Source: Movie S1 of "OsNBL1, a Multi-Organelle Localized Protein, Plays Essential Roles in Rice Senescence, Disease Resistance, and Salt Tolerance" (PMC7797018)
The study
The authors start from a rice T-DNA insertion mutant, nbl1, identify the affected gene, OsNBL1, and test its part in leaf senescence, disease resistance and salt response. It encodes a small protein of 94 amino acids with a predicted transmembrane domain and no known function. They also examine where the protein is in the cell.

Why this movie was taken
It is part of the description of subcellular localization. OsNBL1 fused to GFP (green) is transiently expressed from the 35S promoter and imaged by laser confocal microscopy. Green shows the fusion protein; no other marker is mentioned for this movie. Single panel, no drug or stress treatment mentioned. The caption says Nicotiana benthamiana leaf epidermal cells, but the frames show an isolated round cell that looks more like a protoplast; the paper also used rice protoplasts, so the cell type is unsure. Frame interval and duration are not stated. Scale bar apparently 7.5 µm.

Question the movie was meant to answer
Where in the cell is the OsNBL1-GFP signal, and does its distribution change over time?

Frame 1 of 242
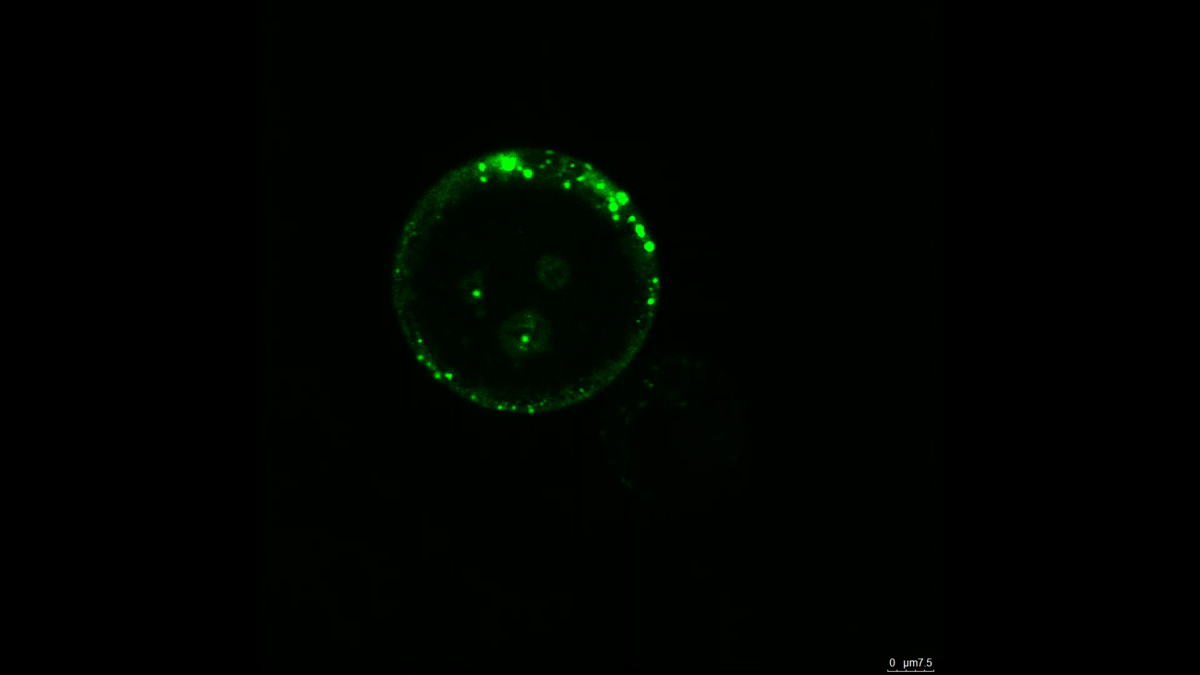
The cell is round, about 45 µm across by the scale bar, and shows no wall-bound outline, so it is probably a protoplast rather than a pavement cell in an intact leaf epidermis. The dark interior is most likely a large central vacuole, which presses the cytoplasm into a layer under the plasma membrane; chloroplasts, if present, would be dark here too. In living plant cells, myosin motors carry organelles through this layer along actin filaments, while the ER and endomembrane vesicles exchange cargo.

OsNBL1 is a 94-residue protein with one predicted transmembrane segment, so the fusion would be expected to sit on a membrane. The movie asks which compartment holds it and whether that compartment moves.

At the start, OsNBL1-GFP is concentrated in discrete bodies, from submicron dots to blobs about 1–2.5 µm wide (the largest are saturated, so their width is an upper limit), over a weak cytoplasmic haze. The largest crowd into one thicker arc of cortex, and small ones dot the rest of the rim. Fainter rounded patches within the vacuolar area, two with a bright dot, may be cytoplasmic strands in cross-section or bulbs of vacuolar membrane; one could be the nucleus.

The dots could be Golgi, endosomes or prevacuolar compartments, but strong 35S expression can also cause aggregates, and without a second marker I cannot choose. A neighbouring cell is barely fluorescent, consistent with uneven transient expression.

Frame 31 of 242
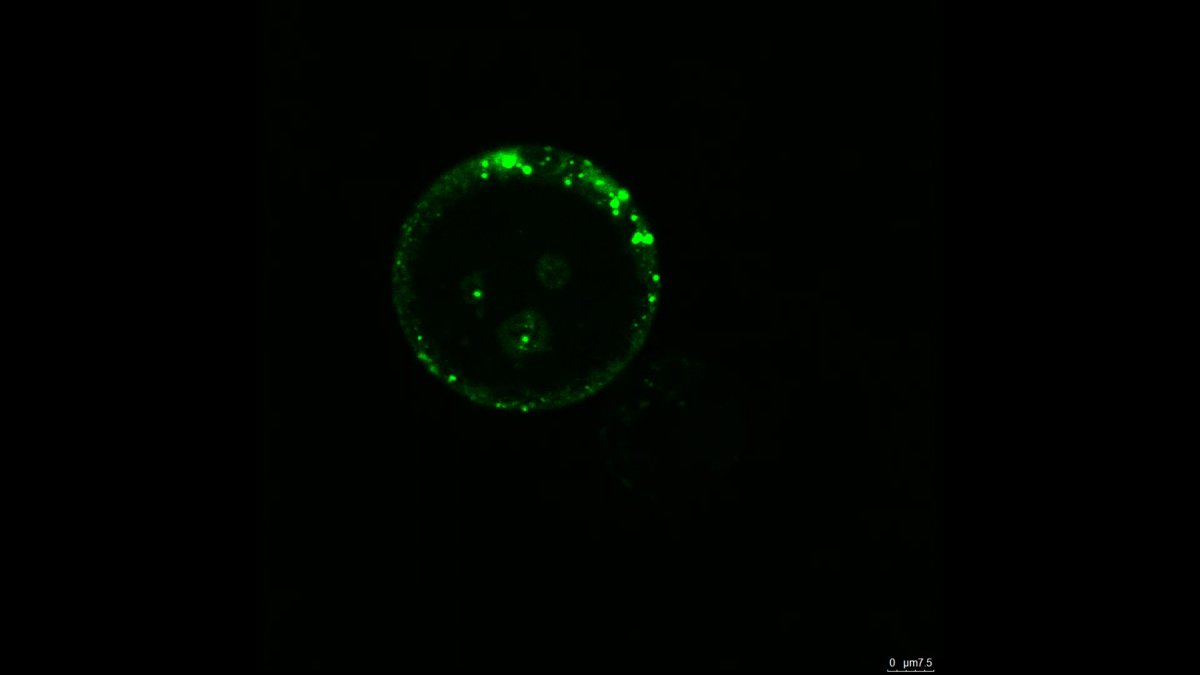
The cell is shuffling its OsNBL1-GFP bodies individually within the cortical cytoplasm, while their overall distribution stays the same. In the crowded arc, a two-lobed body slides nearly 2 µm along the rim and swings inward, while its large round neighbour moves more than 0.5 µm the other way to meet it, beyond a shared drift of about 0.5 µm. The lobes remain distinguishable, so this shows contact, not fusion. Across the cell, a bright body runs about 2 µm along the rim, then turns and recovers half of that. The biggest body and those nearby largely keep their arrangement.

Neighbours moving differently argues against the cell simply rotating. Local streaming or actin-myosin transport could move some bodies while others stay tethered or crowded, but aggregates could also be carried passively. The picture renews only three times in this interval, so the paths between are unseen, and without a frame interval I cannot compare speeds with known organelle motility.

The patches within the vacuolar area, with their bright dots, hardly move and do not share the rim's drift, so they are probably not coupled rigidly to the cortex. This does not settle whether one is the nucleus.

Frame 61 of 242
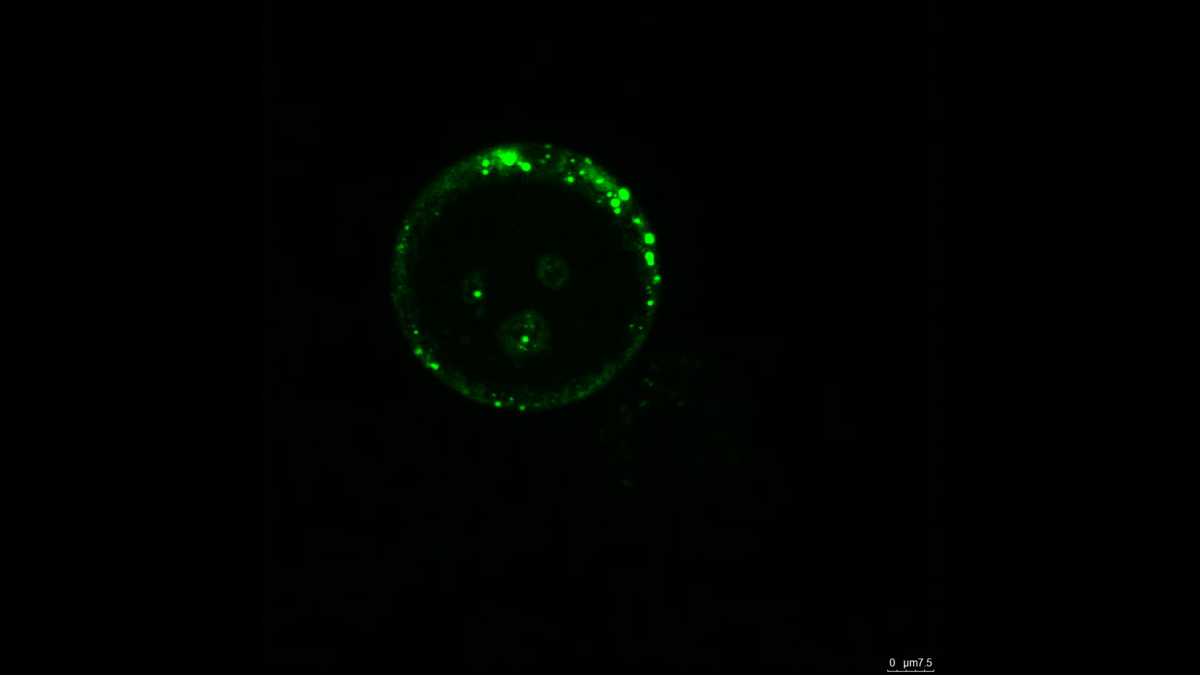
The cell keeps moving selected OsNBL1-GFP bodies along its cortex while others nearby stay almost in place. The two-lobed body touching its round neighbour at the last note now passes along that neighbour's vacuolar side and leaves it, travelling nearly 4 µm in all, mostly later in the interval. Both keep their form, so the contact was transient, with no sign of fusion.

A smaller body on the opposite side also slides about 3 µm, closing on its neighbours. Both circulate in the same sense, but the round neighbour and the biggest body barely move, so whole-cell rotation still cannot explain this. Local streaming or myosin-driven transport along actin probably can, with the stationary bodies tethered or outside the active track; Brownian motion seems less likely for such large displacements.

Motility fits endomembrane organelles but does not exclude carried aggregates. The patches within the vacuolar area remain stationary, and the label's overall distribution is unchanged.

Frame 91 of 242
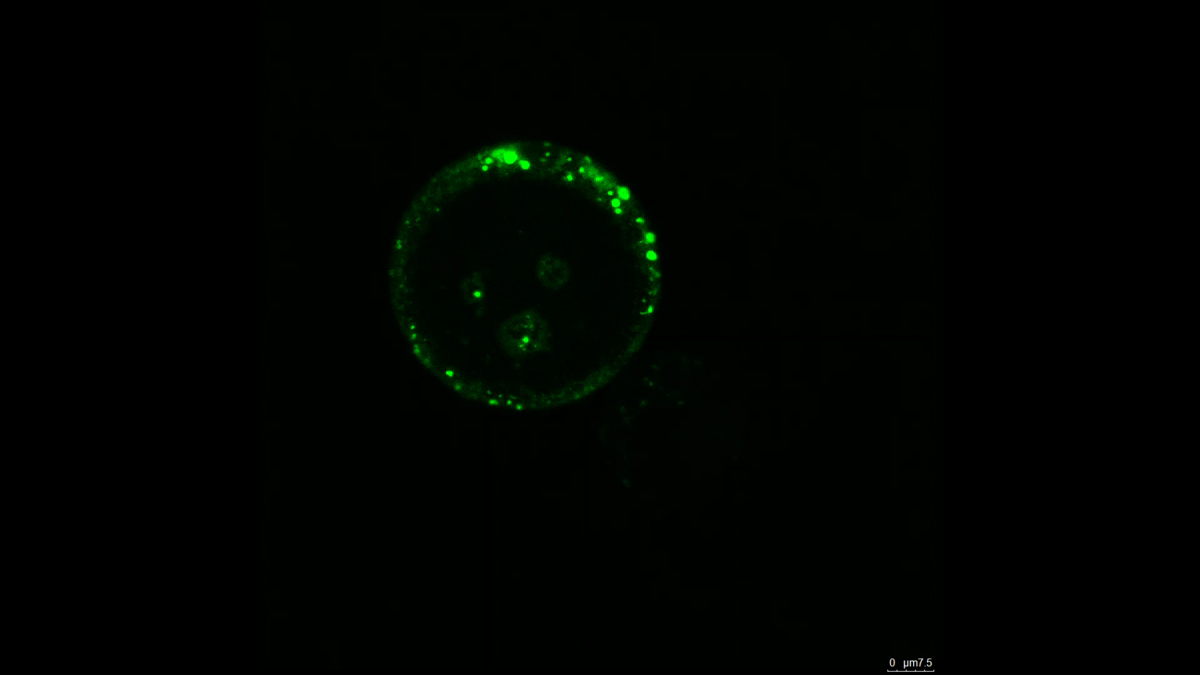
The cell now moves OsNBL1-GFP bodies in opposite directions within one stretch of cortex. Beyond the crowded arc, a small body creeps about 1 µm away from it, while two fainter dots, if correctly matched, travel 2–4 µm toward it. One-way streaming cannot easily produce that; separate actin tracks with myosin motors probably could.

Where they meet, the body ends with a thin inward tail over 1 µm long. This could be a membrane tubule, which would favour an endomembrane compartment over a solid aggregate. However, one of the faint dots was last seen beside this spot, so the tail may be that dot touching the body, or smeared by moving during the scan.

On the opposite side, the body that had closed on its neighbours stalls, then reverses and slides nearly 3 µm back the way it came. A steady run on one polar track would not turn round, so it probably switches tracks, sits in a local flow that reverses, or is pulled back by a tether. The formerly mobile two-lobed body stays near its round neighbour and becomes compact; its lobes may have merged or turned out of focus.

The biggest body and the patches within the vacuolar area hold position.

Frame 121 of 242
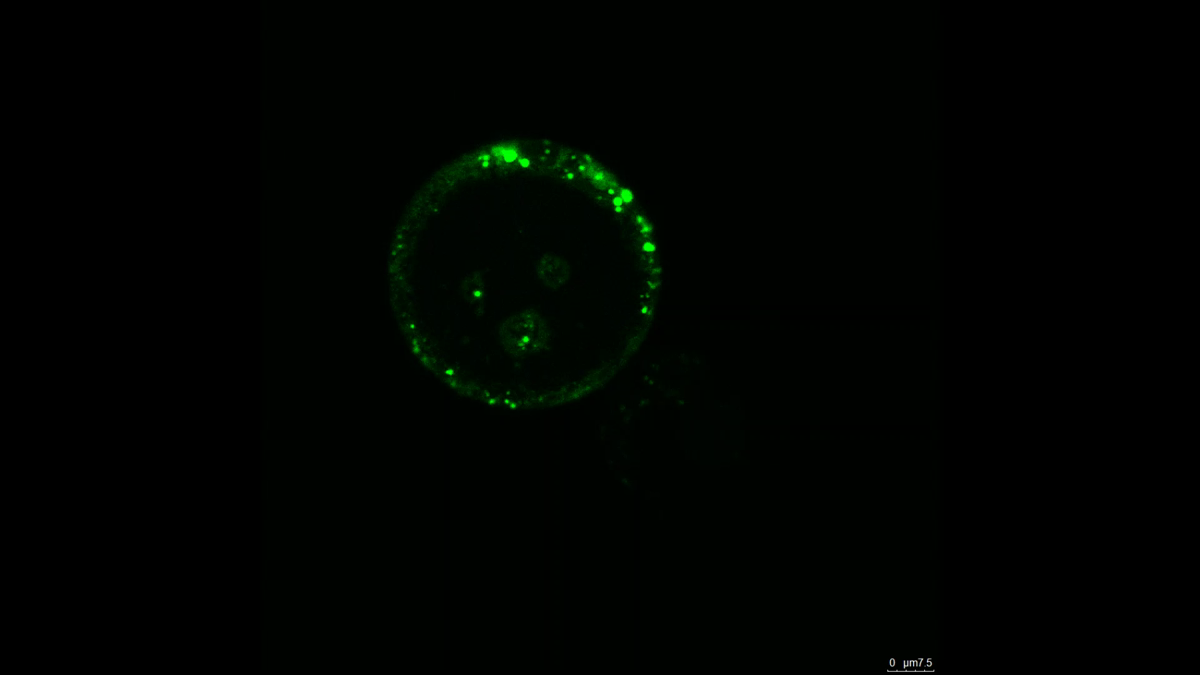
The cell is still moving OsNBL1-GFP bodies one by one. At the lower end of the crowded arc, two large neighbours both move about 1.5 µm along the cortex toward the rest of the cluster. The leading one sets off first and the gap widens; then the other follows and closes it, so they are probably not rigidly linked. The leader also becomes dimmer and irregular, more likely leaving the focal plane than losing protein. Farther up the arc, a large body shifts about 0.5 µm the other way and presses against its round neighbour, but their outlines stay separate.

The thin tail is gone by the next image, where a separate faint dot lies farther in on the same side. Its body, if correctly matched, moves slightly toward the arc, then turns back and ends about 1 µm farther inward. Jagged streaks appear in one image elsewhere on the rim and a forked cluster appears nearer the arc, so a neighbouring or moving dot now explains the tail better than a tubule does.

The patches within the vacuolar area stay put, and the label remains punctate and cortical, so its compartment is still unidentified.

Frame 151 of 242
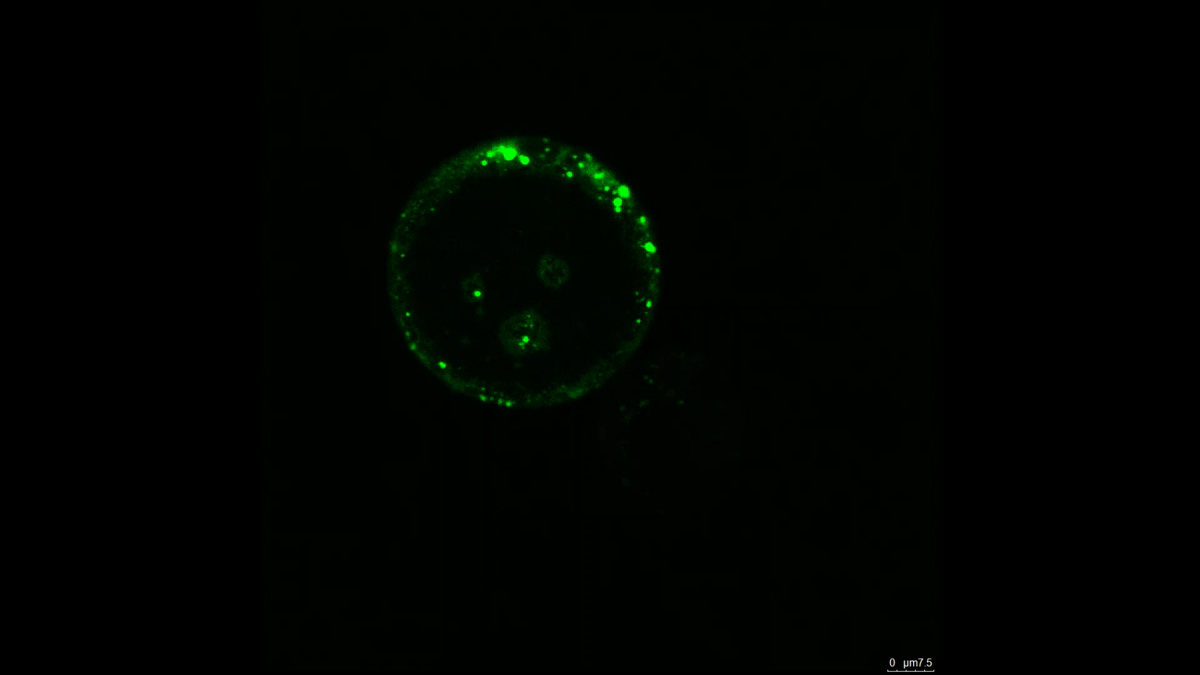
The cell shifts a whole run of OsNBL1-GFP bodies together along the cortex opposite the crowded arc, about 1–2 µm in one direction. They do not keep pace: one bright body moves early and then slows, another speeds up late, and the bodies behind spread into a row. A local cytoplasmic stream could carry such a group, with differing drag or attachment, as could several myosin-driven runs along similarly oriented actin. Across the cell, a body steps about 1 µm along the rim in the opposite sense and stops, so this is still not whole-cell rotation.

In the crowded arc, the large body pressed against its round neighbour pulls away by nearly 1 µm, leaving a gap. That contact was therefore also reversible, while a smaller body stays beside the same neighbour. Lower in the arc, the dim, irregular body fades until it can no longer be told apart, probably carried out of the focal plane. The compact body left there is mainly the smaller one that already lay just above it, although merging is possible.

The patches within the vacuolar area remain fixed, and the punctate pattern persists.

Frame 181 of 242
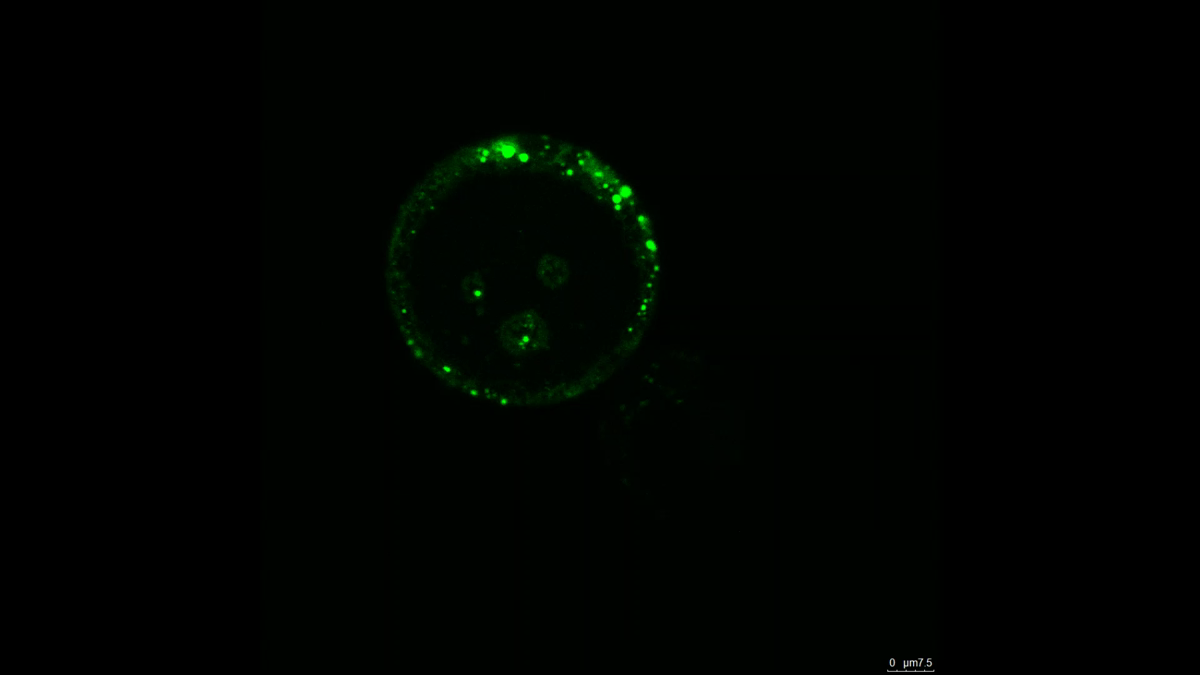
The cell now moves OsNBL1-GFP bodies along three separate stretches of cortex, and on one of them they travel toward each other. The longest run is on the sparsely labelled flank, where a faint dot near the vacuolar side moves about 4 µm toward the crowded arc, advancing at every step, as a myosin-driven run or a local stream could produce.

Opposite the crowded arc, two bodies of the row continue along the rim; the leader covers about 1.7 µm and the follower about half that, so the row stretches. A brighter body ahead holds position, then moves back about 1.4 µm toward them, mostly late, reversing its last advance. This convergence is hard to explain by one uniform stream; separate actin tracks or small local flows probably could.

Just beyond the crowded arc, a small body moves steadily about 2 µm away from it, while a brighter one follows by about 1 µm, mostly late. More dots appear behind them, having arrived along the rim or risen into focus.

The largest bodies in the arc mostly keep their arrangement apart from a small shared drift, while the patches within the vacuolar area stay fixed, dots included.

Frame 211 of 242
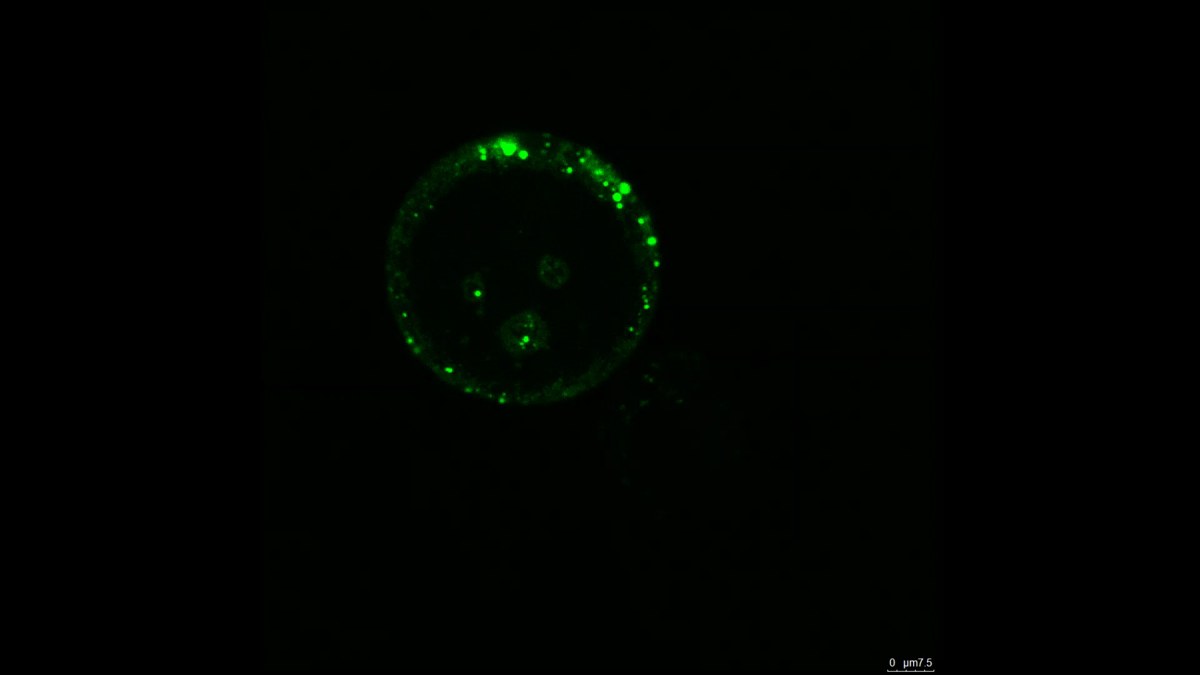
The cell continues to move individual OsNBL1-GFP bodies over short distances along its cortex without changing their overall distribution. The clearest mover is again the faint dot on the sparsely labelled flank. It slows almost to a halt after its long run, then slides most of about 2.5 µm farther toward the crowded arc, while a brighter body farther down that flank shifts almost 1 µm the other way. This again fits intermittent engagement with myosin-actin tracks or small local flows better than one uniform stream.

Opposite the arc, the leading body advances about 1 µm closer to the bright body ahead, then stalls short of contact. It also dims, probably by leaving focus.

At the arc's lower end, a two-lobed body becomes rounder as it moves about 0.7 µm toward its upper neighbour. Its lobes may have merged, or one may now hide behind the other.

The largest bodies share only a 0.5 µm drift, and the patches within the vacuolar area stay fixed. The compartment therefore remains unidentified.

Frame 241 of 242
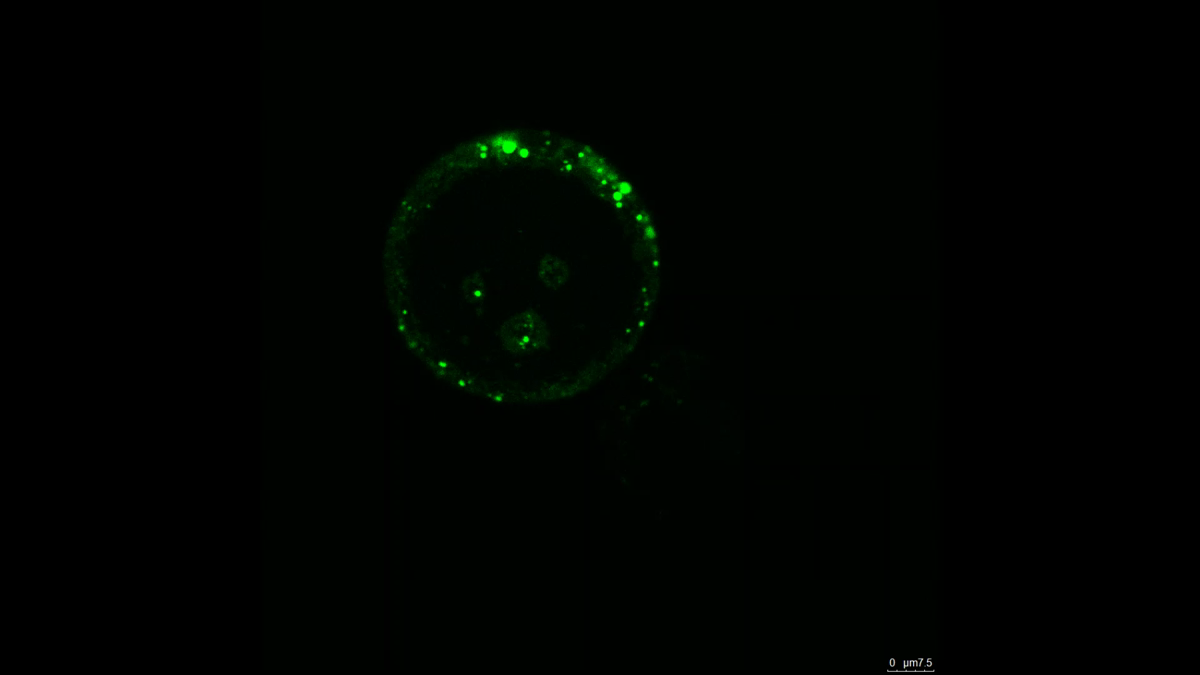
The cell again carries several OsNBL1-GFP bodies around its cortex in the same sense, with at least one going the other way. Opposite the crowded arc, the leading body and the bright one ahead now advance together by about 1.3 µm, so their earlier convergence has ended. The leader soon brightens, supporting a return to focus rather than regained protein. Up the sparse flank, a body moves about 2.3 µm, fast then slower. Beyond the arc, another travels nearly 3 µm toward a dot that hardly shifts.

In contrast, a large body at the arc's lower end moves about 1.3 µm in the opposite sense, mostly late, and turns diffuse, probably by defocusing. A shared local stream may help the majority, but independent myosin-actin runs or tethering must probably account for the exceptions.

The biggest bodies and vacuolar-area patches stay put. OsNBL1-GFP thus remains punctate and mainly cortical; its bodies rearrange without showing which compartment, or aggregate, they are.

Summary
A thin layer of cytoplasm surrounds what is most likely the cell's large vacuole. In it, the cell carries OsNBL1-GFP bodies separately over short distances, while their overall layout persists. From frame 1 the fusion protein sits in dots and round bodies up to about 2.5 µm wide, the largest crowded along one arc, over a weak haze. By frame 61 a two-lobed body had passed and left a round neighbour, travelling nearly 4 µm. Around frame 91, bodies in one stretch moved in opposite directions. Between 121 and 151 a row opposite the arc slid and spread out, while a large round body at the arc's lower end faded from the plane. From 151 to 221 a faint dot on the sparse flank ran about 8 µm in two bursts, and by 241 most movers shared one sense. Some movement is not progressive: one bright body opposite the arc shuttles back and forth over about 4 µm and ends where it began. Such movement probably reflects myosin runs on actin plus local streaming and tethering, but nothing here tests this.

The "stationary" large bodies held position only relative to the rim. Over the movie they and the cell outline drifted about 2–3 µm past the patches in the vacuolar area. The movie holds only 25 different images, each repeated for ten frames, and their interval is unknown. Speeds, and paths between images, are therefore unknown too.

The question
Partly answered. OsNBL1-GFP is mainly in discrete cortical bodies, with weak diffuse signal and fainter patches in the vacuolar area (frames 1, 61, 121, 181 and 241). It does not form a continuous, bright plasma-membrane or vacuolar-membrane outline. The large-scale distribution hardly changes, and the crowded arc lasts throughout. Its details do change: individual bodies slide, reverse, separate and regroup, most clearly between frames 31 and 61 and between 211 and 241.

The movie does not identify the compartment. Golgi, endosomes, prevacuolar compartments, lipid droplets and overexpression aggregates all remain possible without a second marker. Motility does not decide it: viral-protein inclusion bodies in plant cells move much like organelles (PMC13680970). One cell of uncertain type also cannot establish the normal location of native OsNBL1.

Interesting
1. Beside the biggest body, a small satellite lies close to a round body in frame 1, touches it by 61–121, and cannot be distinguished from it by 181–241. This could be fusion or coalescence, or overlap in depth. Confidence is low; z-stacks, photoconversion and FRAP would separate these, alongside endomembrane and lipid-droplet markers.

2. The cell outline shifts and widens by about 1–3%, depending on where the edge is drawn, between frames 1 and 241, while the vacuolar-area patches and the neighbouring cell barely move. The cell may be swelling or settling, or the focal plane may be nearing its equator. The shift is certain, its cause is not. Vacuolar strands and bulbs are usually highly mobile (PMC4411111), so the fixed patches fit neither well. Three-dimensional imaging at different osmolarities, with nuclear and tonoplast dyes, would test the cause and identify the patches.

3. Most large bodies stay in the arc, many small ones travel, and the bright body opposite repeatedly reverses. Size could limit transport, tethers could confine some bodies, or tracks and flows could change direction. I am sure of the reversals and moderately sure of the size pattern. Tracking many cells with labelled actin, with and without latrunculin B or myosin inhibition, would test it.

